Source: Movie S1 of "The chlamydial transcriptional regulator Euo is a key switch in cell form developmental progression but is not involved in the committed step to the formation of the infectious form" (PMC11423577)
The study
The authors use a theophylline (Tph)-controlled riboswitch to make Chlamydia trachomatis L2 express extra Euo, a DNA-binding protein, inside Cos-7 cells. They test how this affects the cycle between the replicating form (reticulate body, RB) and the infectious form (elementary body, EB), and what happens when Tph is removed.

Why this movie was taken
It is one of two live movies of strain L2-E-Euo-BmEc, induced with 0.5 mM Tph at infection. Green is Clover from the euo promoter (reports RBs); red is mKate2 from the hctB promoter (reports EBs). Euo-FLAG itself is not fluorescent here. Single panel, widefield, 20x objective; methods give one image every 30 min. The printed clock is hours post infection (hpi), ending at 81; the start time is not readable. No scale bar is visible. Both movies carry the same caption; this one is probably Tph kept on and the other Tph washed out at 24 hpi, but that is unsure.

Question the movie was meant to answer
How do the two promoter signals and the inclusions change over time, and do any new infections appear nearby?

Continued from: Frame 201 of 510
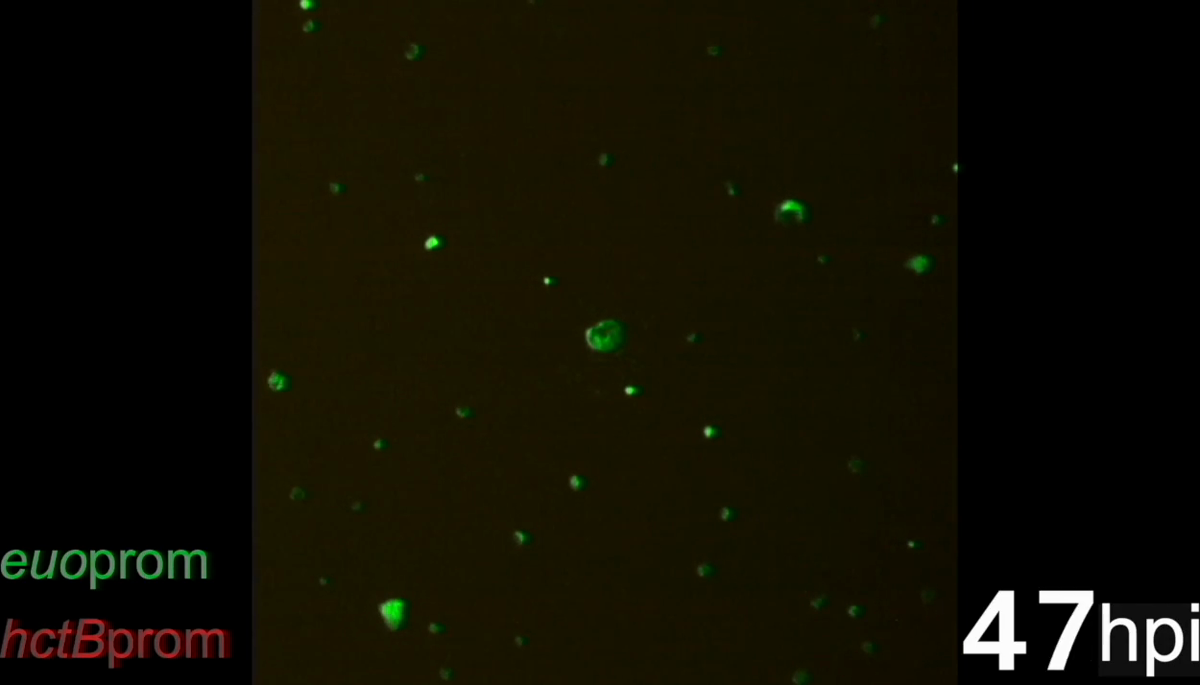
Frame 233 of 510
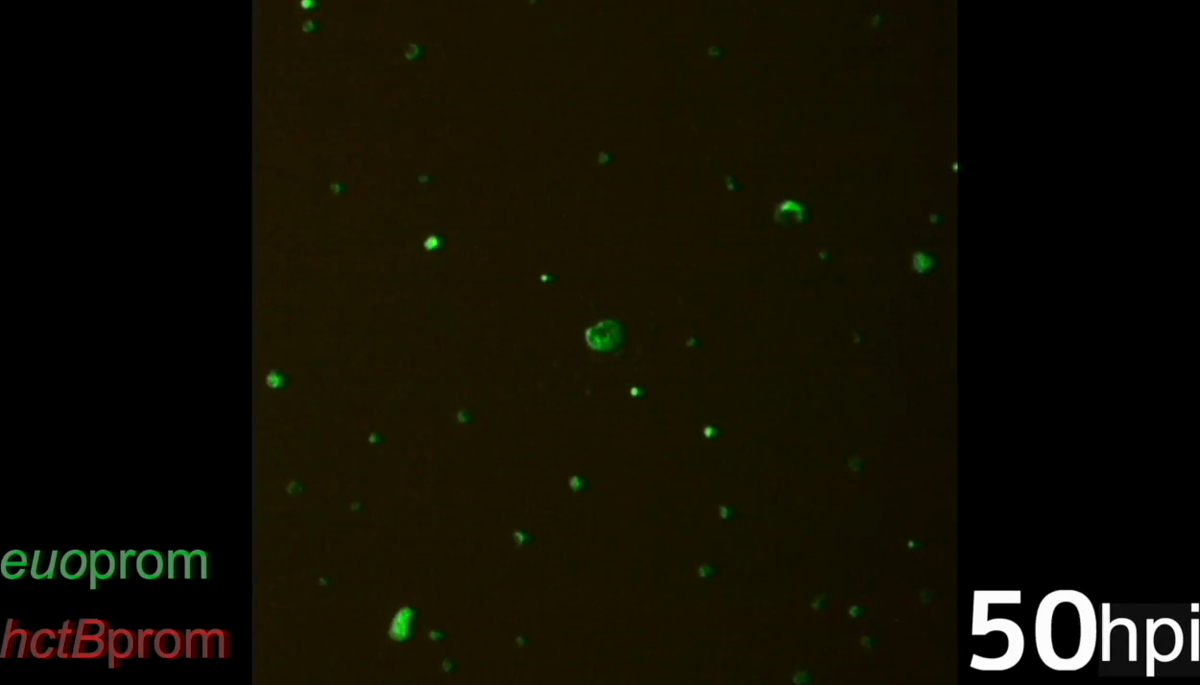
The lower-left inclusion is still intact and is being reshaped, probably by a host cell that is moving or turning. Its wedge lengthens again by about 48 hpi, then drifts slightly and roughly holds that form to 50 hpi, with its Clover still bright though somewhat uneven. The central inclusion began losing Clover as it changed shape, but this one has not clearly lost any in three hours, so deformation alone does not signal rupture. The re-lengthening also weakens my suggestion of a steadily contracting host cell.

The first rupture keeps its crescent and the central one its grainy body, while the left-margin remnant draws together and becomes smaller, probably as its host debris collapses.

A few very faint Clover specks appear beside the central remnant by about 49-50 hpi, roughly 13 hours after it ruptured. They could be released bacteria or debris settling nearby, or very young infections. Only growth and brightening would show the last.

HctB-driven mKate2 remains unconvincing at 50 hpi, when untreated L2 inclusions are normally rich in EBs, so continued repression by Euo still fits best. No new infection appears near the first rupture after about 22 hours.

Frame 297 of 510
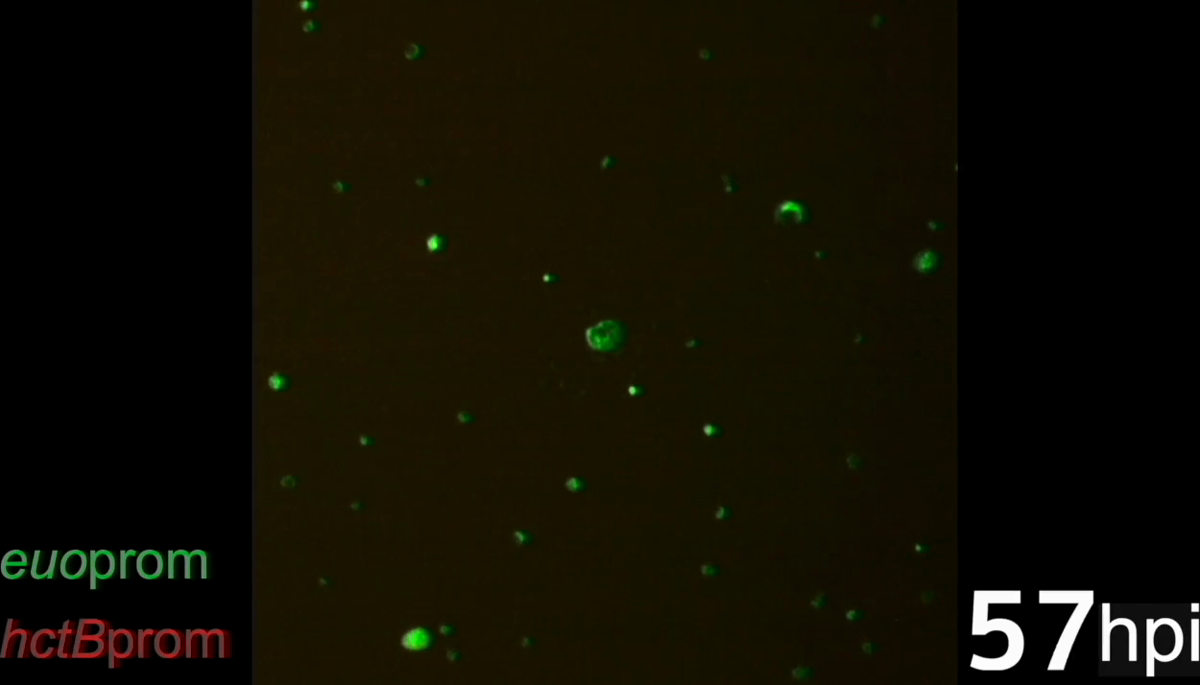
The lower-left inclusion rounds up but stays intact. Its Clover-filled wedge holds until about 51 hpi, shortens into a compact oval by 52 hpi as it shifts slightly, then keeps that form to 57 hpi. Host cytoskeleton is known to cage and shape inclusions, so the host cell has probably rounded or partly detached, letting the inclusion relax. The central inclusion lost Clover as it rounded, but this one stays bright for five more hours, so rounding alone does not mean rupture. It could still precede host death.

The right-margin infection enlarges by about 15%, so some RB multiplication probably continues. The crescent and the central remnant hold their Clover, while the left-margin remnant loses a little more. The faint specks near the central remnant persist but hardly brighten, which fits debris or stranded bacteria better than growing infections.

HctB-driven mKate2 remains unconvincing. If theophylline had been removed at 24 hpi, viable RBs would have had 33 hours to resume maturation, so continued induction is the likelier condition. About 29 and 20 hours after the first two ruptures, no growing new infection is visible near either, consistent with few or no infectious EBs, though the availability of healthy host cells there cannot be seen.

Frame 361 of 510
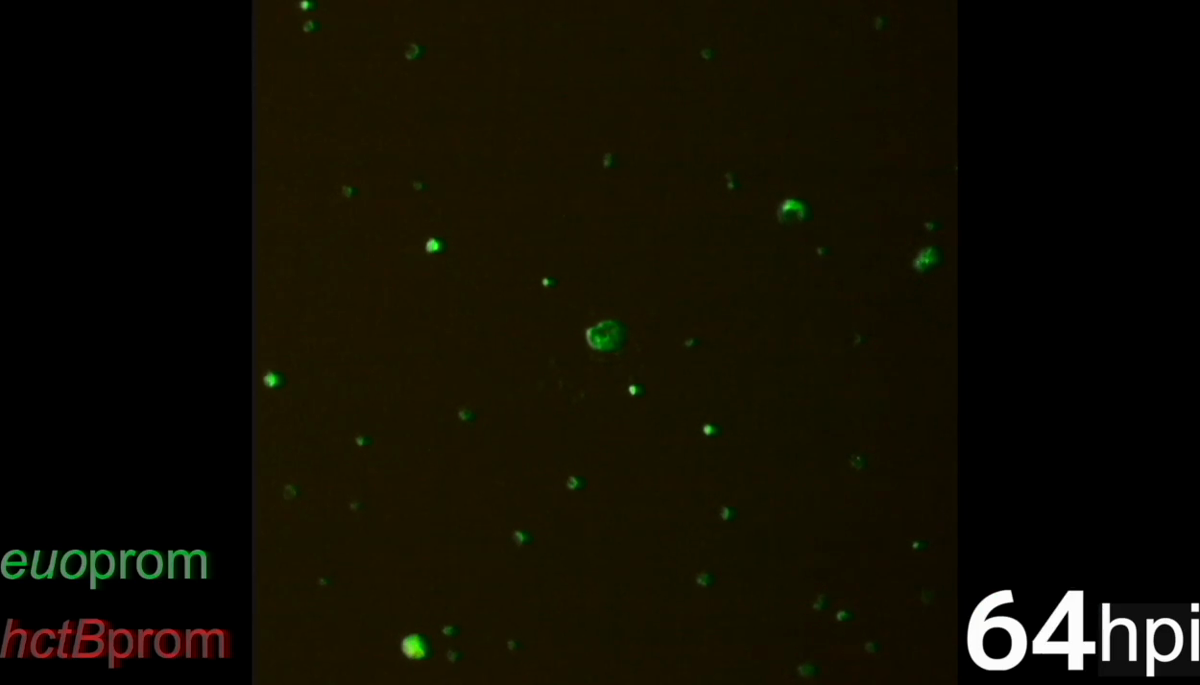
The lower-left inclusion begins to show weak signal in the hctB-driven mKate2 channel. From about 60 hpi this signal spreads from one edge into the body of the inclusion and persists to 64 hpi, while Clover stays strong. The inclusion had a similar size and Clover earlier without it, and the other large infections do not gain it, so bleed-through from Clover is unlikely. A few RBs are probably escaping Euo repression and starting to mature, perhaps after losing the construct or through leaky late-gene expression; autofluorescence in a dying host cell is possible. Clover is known to be stable enough to remain in bacteria that have switched to hctB (PMC10134819), so both signals together are expected.

The right-margin infection enlarges by nearly a tenth, slower than before. The crescent and the patchy central body persist, and small shifts in the remnants look like rearrangement or host movement rather than regrowth.

No growing new infection appears near the first rupture, now about 36 hours old, or the central one, nearly 29 hours old, where the faint specks have not brightened. That would normally be ample time for released EBs to found visible inclusions, so little or no infectious release is the best reading.

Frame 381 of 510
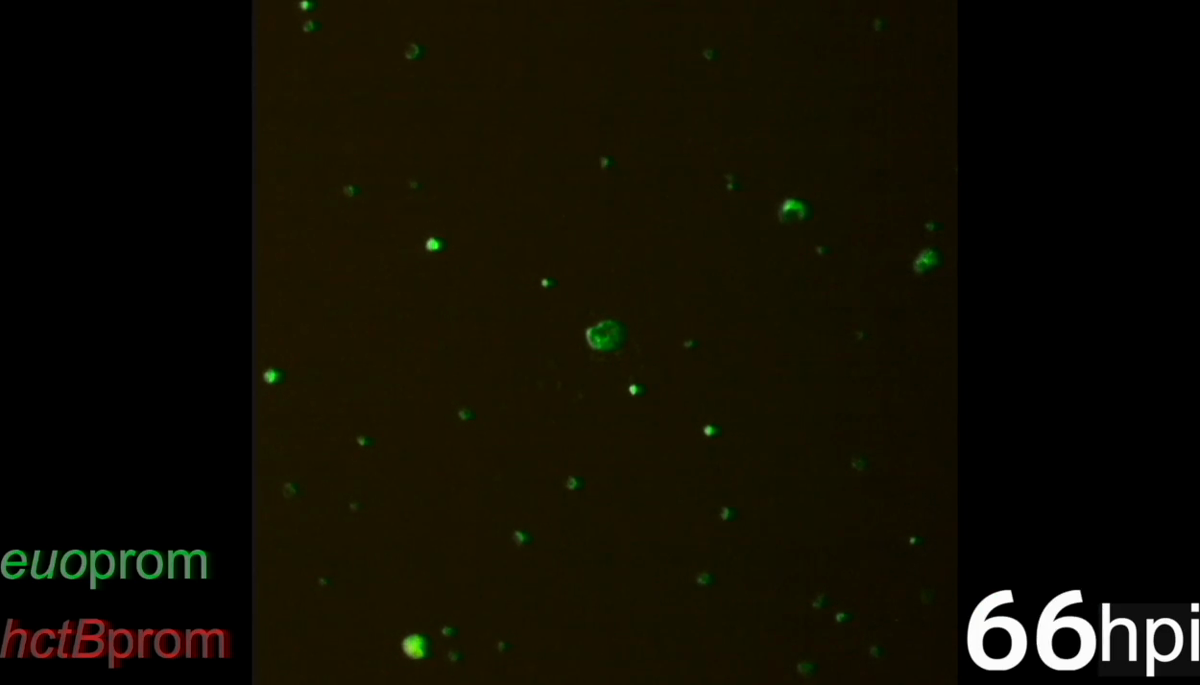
The infections change little from 64 to 66 hpi, with no further rupture, no clear growth and no new infection. The compact lower-left inclusion keeps its strong Clover, so its bacteria remain contained, and it also keeps the weak hctB-driven mKate2 it gained after about 60 hpi. Because that signal persists, a brief imaging fluctuation is unlikely, but it stays far weaker than Clover, so at most a minority of its bacteria seem to be maturing. The crescent, the central body and the left-margin remnant hold what they had. Stable Clover cannot separate living, repressed RBs from dead ones.

The left-margin remnant is now a compact, fairly bright body, probably because its retained bacteria have been drawn together; its total Clover has fallen since the rupture, so it has not regrown. A few small bodies, including one near the lower right margin, drift slightly while their neighbours stay put, so they are probably being carried by moving host cells or are loose debris. None enlarges or brightens as a growing infection should, about 38 hours after the first rupture and 31 after the central one.

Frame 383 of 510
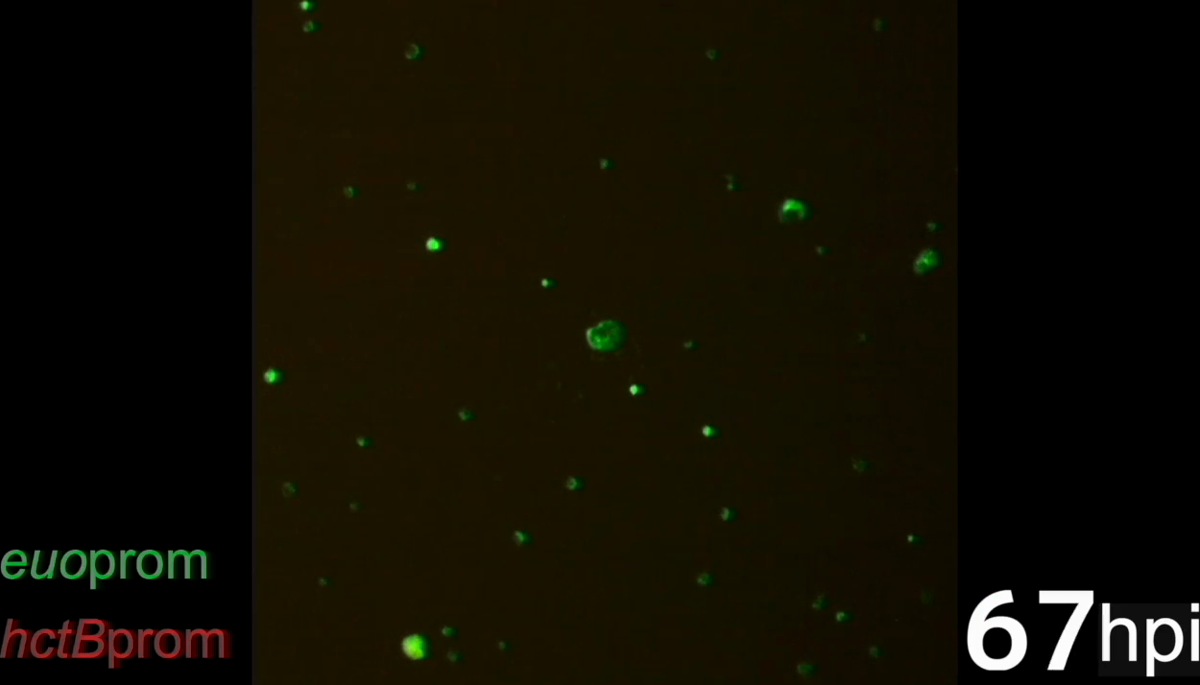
The infections do not visibly change as the clock passes from 66 to 67 hpi. The compact lower-left inclusion still holds its bacteria, with strong Clover, weak hctB-driven mKate2 and the same outline, and the remnants of the three ruptures lose nothing further. The interval is too short to test growth: at this movie's pace of about nine frames per hour, it probably covers only some fifteen minutes, far less than one RB division.

The small body near the lower right margin, and one or two fainter ones, continue to creep while the large inclusions stay in place. Whole-field drift therefore cannot explain it, and slow carriage by a host cell or loose debris remains likely. None enlarges or brightens, so this movement is not a sign of new infection. In the other inclusions hctB-driven mKate2 is still unconvincing, leaving open whether their bacteria are living, repressed RBs or dead cells retaining stable Clover.

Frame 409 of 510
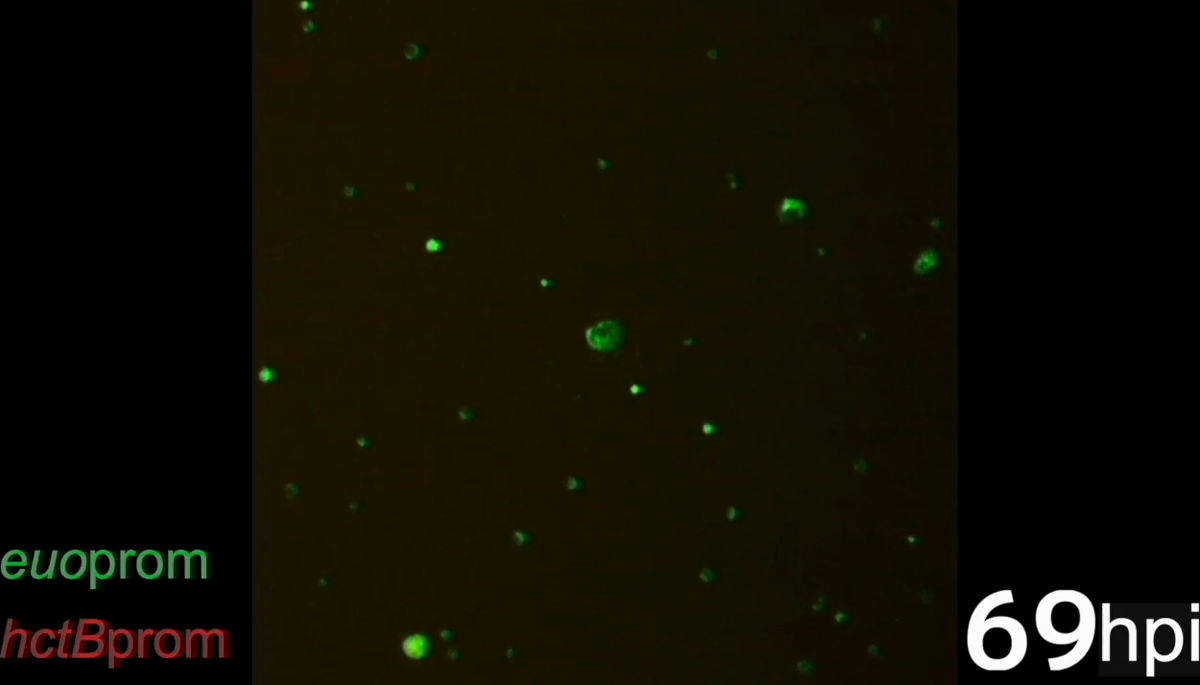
The infections remain largely arrested from 67 to 69 hpi: none clearly grows or ruptures. The compact lower-left inclusion still contains its Clover-bright bacteria with weak hctB-driven mKate2, and no other inclusion gains any. The right-margin infection has stopped enlarging, and the crescent and the central remnant lose nothing further, so whatever holds those bacteria in place is stable.

What movement there is belongs to individual bodies. The left-margin remnant, left by the 43-45 hpi rupture, creeps outward, while several small bodies in the lower half shift a little the other way and the large inclusions stay put. These differing directions rule out stage drift. The remnant keeps most of its Clover as it moves, so its bacteria travel as one compact clump, probably in a shrunken or loosening dead host cell, or dragged by a living neighbour. Unlabelled host cells cannot tell these apart.

No growing new infection appears about 41, 34 and 24 hours after the three ruptures, so the third site now also supports little or no infectious release.

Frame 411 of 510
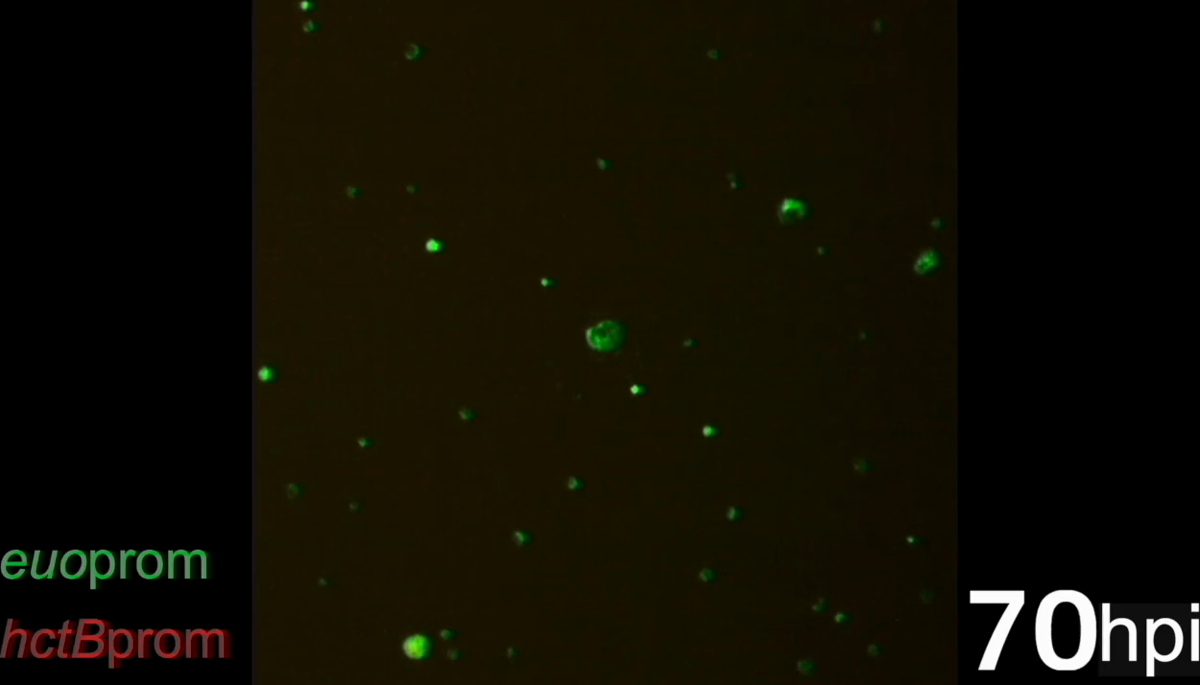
The infections do not visibly change as the clock passes from 69 to 70 hpi. The compact lower-left inclusion stays full of Clover and keeps its weak hctB-driven mKate2, the crescent and the central and left-margin remnants keep their bacteria, and mKate2 is not convincing in any other infection. At this movie's pace the interval is probably about fifteen minutes, too short to show RB division or a new round of reporter expression, so this stillness adds almost nothing to the case for arrest.

The left-margin remnant creeps very slightly while the large inclusions stay put, which fits slow carriage by host material, as already suggested. No new infection appears near the ruptures. About eleven hours remain, so any late founder bacteria could still reveal themselves by growing and brightening.

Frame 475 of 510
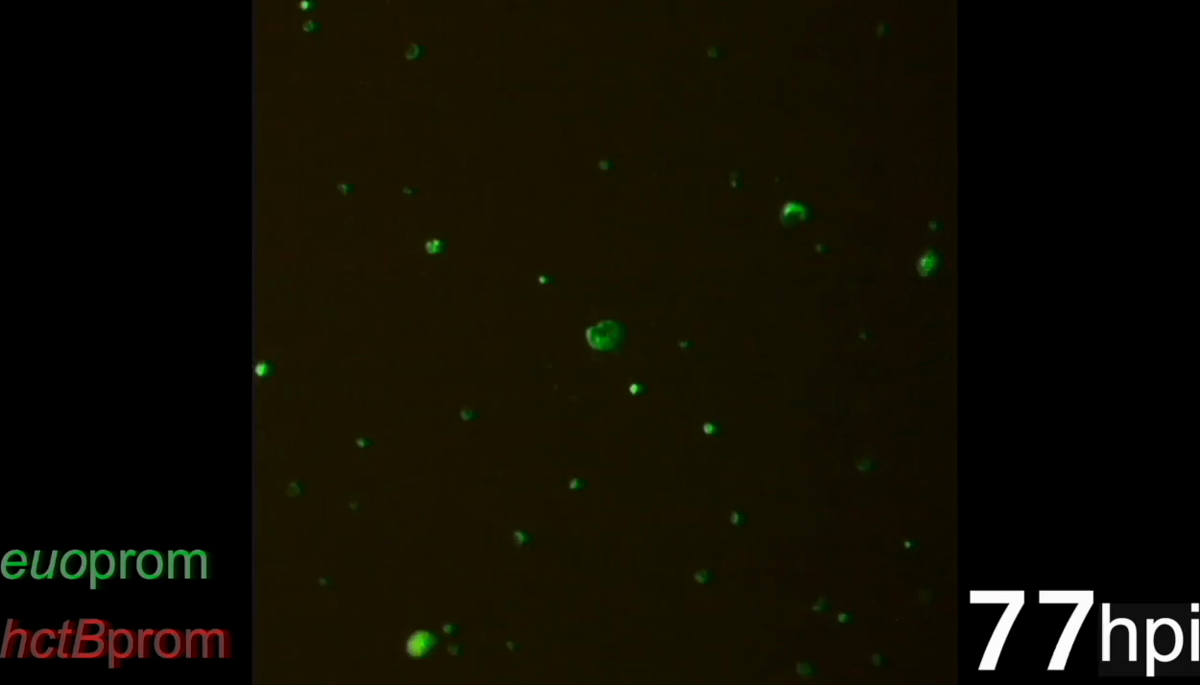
A faint new Clover focus appears just above the first rupture's crescent. It is absent earlier, becomes detectable at about 75-76 hpi and is slightly larger and brighter by 77 hpi. This is how a young infection should begin, with the euo promoter switching on in a newly infected cell, so it may be the first reinfection in this field; debris drifting into focus is still possible. If real, it comes some 47 hours after that rupture, so a recently released EB from any source is as likely as one from the rupture itself.

Another, smaller infection breaks down. The compact inclusion up and to the left of the central remnant holds bright, even Clover through 71 hpi, then within one imaging interval at 72 hpi turns dimmer and patchy, and stays that way to 77 hpi. Its inclusion or host cell probably failed, spilling some bacteria or their protein and leaving clumps behind. It did not enlarge beforehand, so growth to bursting size is an unlikely trigger.

The lower-left inclusion becomes slightly more oval and keeps both Clover and weak hctB-driven mKate2. The right-margin infection starts to compact, and the older remnants only rearrange. No other growing infection appears near the ruptures.

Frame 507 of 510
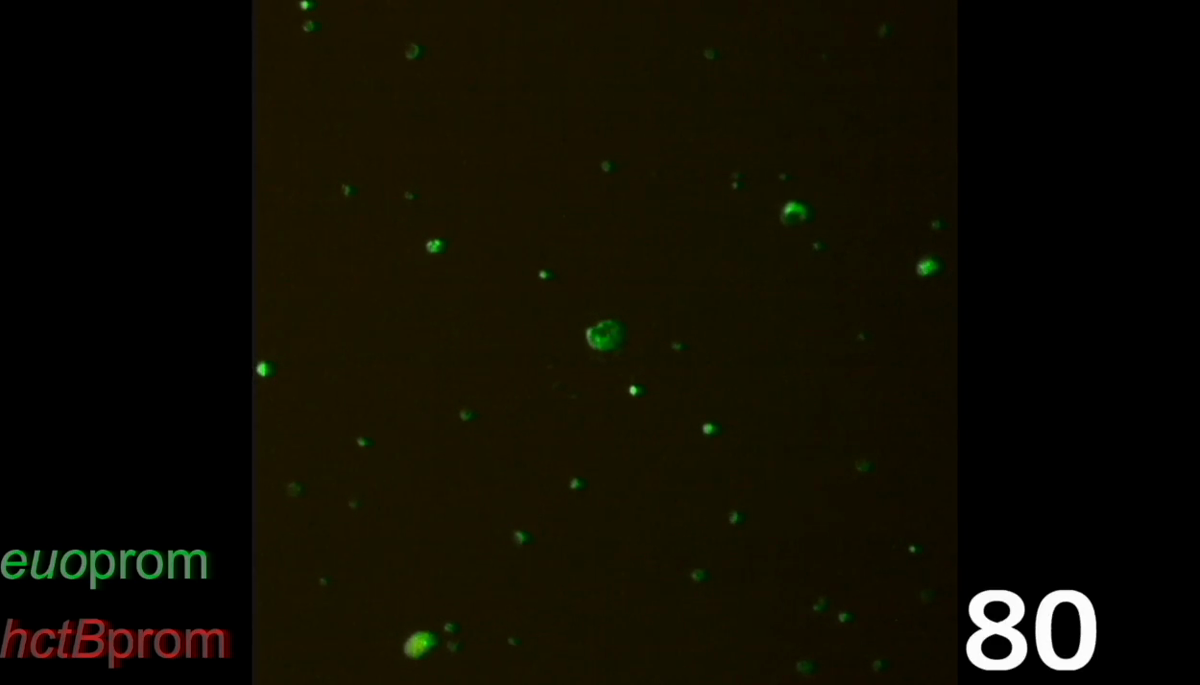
The new Clover focus above the first rupture's crescent is growing. From 77 to 80 hpi it spreads to about four times its area and becomes about five times brighter overall, while the crescent beside it stays constant, so better focus cannot explain it. It is probably an early infection whose founder has switched on the euo promoter and begun to multiply, though drifting material that is settling cannot be fully excluded. A second, weaker point emerges farther above it by 79 hpi and is too faint to judge. Limited infectious release has therefore probably occurred somewhere, very late, but the source cannot be seen.

The established infections remain arrested, and none newly breaks down. All bodies blur and dim together near the end of 77 hpi and recover by 78 hpi, so this is a focus lapse. The ruptures instead affected single infections and never reversed, which supports real loss of bacteria or their protein.

The right-margin infection becomes more compact and tilted. The lower-left inclusion lengthens slightly and keeps its Clover and weak hctB-driven mKate2, so it is the one visible infection where some EBs may be forming. Elsewhere, continued hctB repression fits, though bacterial death cannot be excluded.

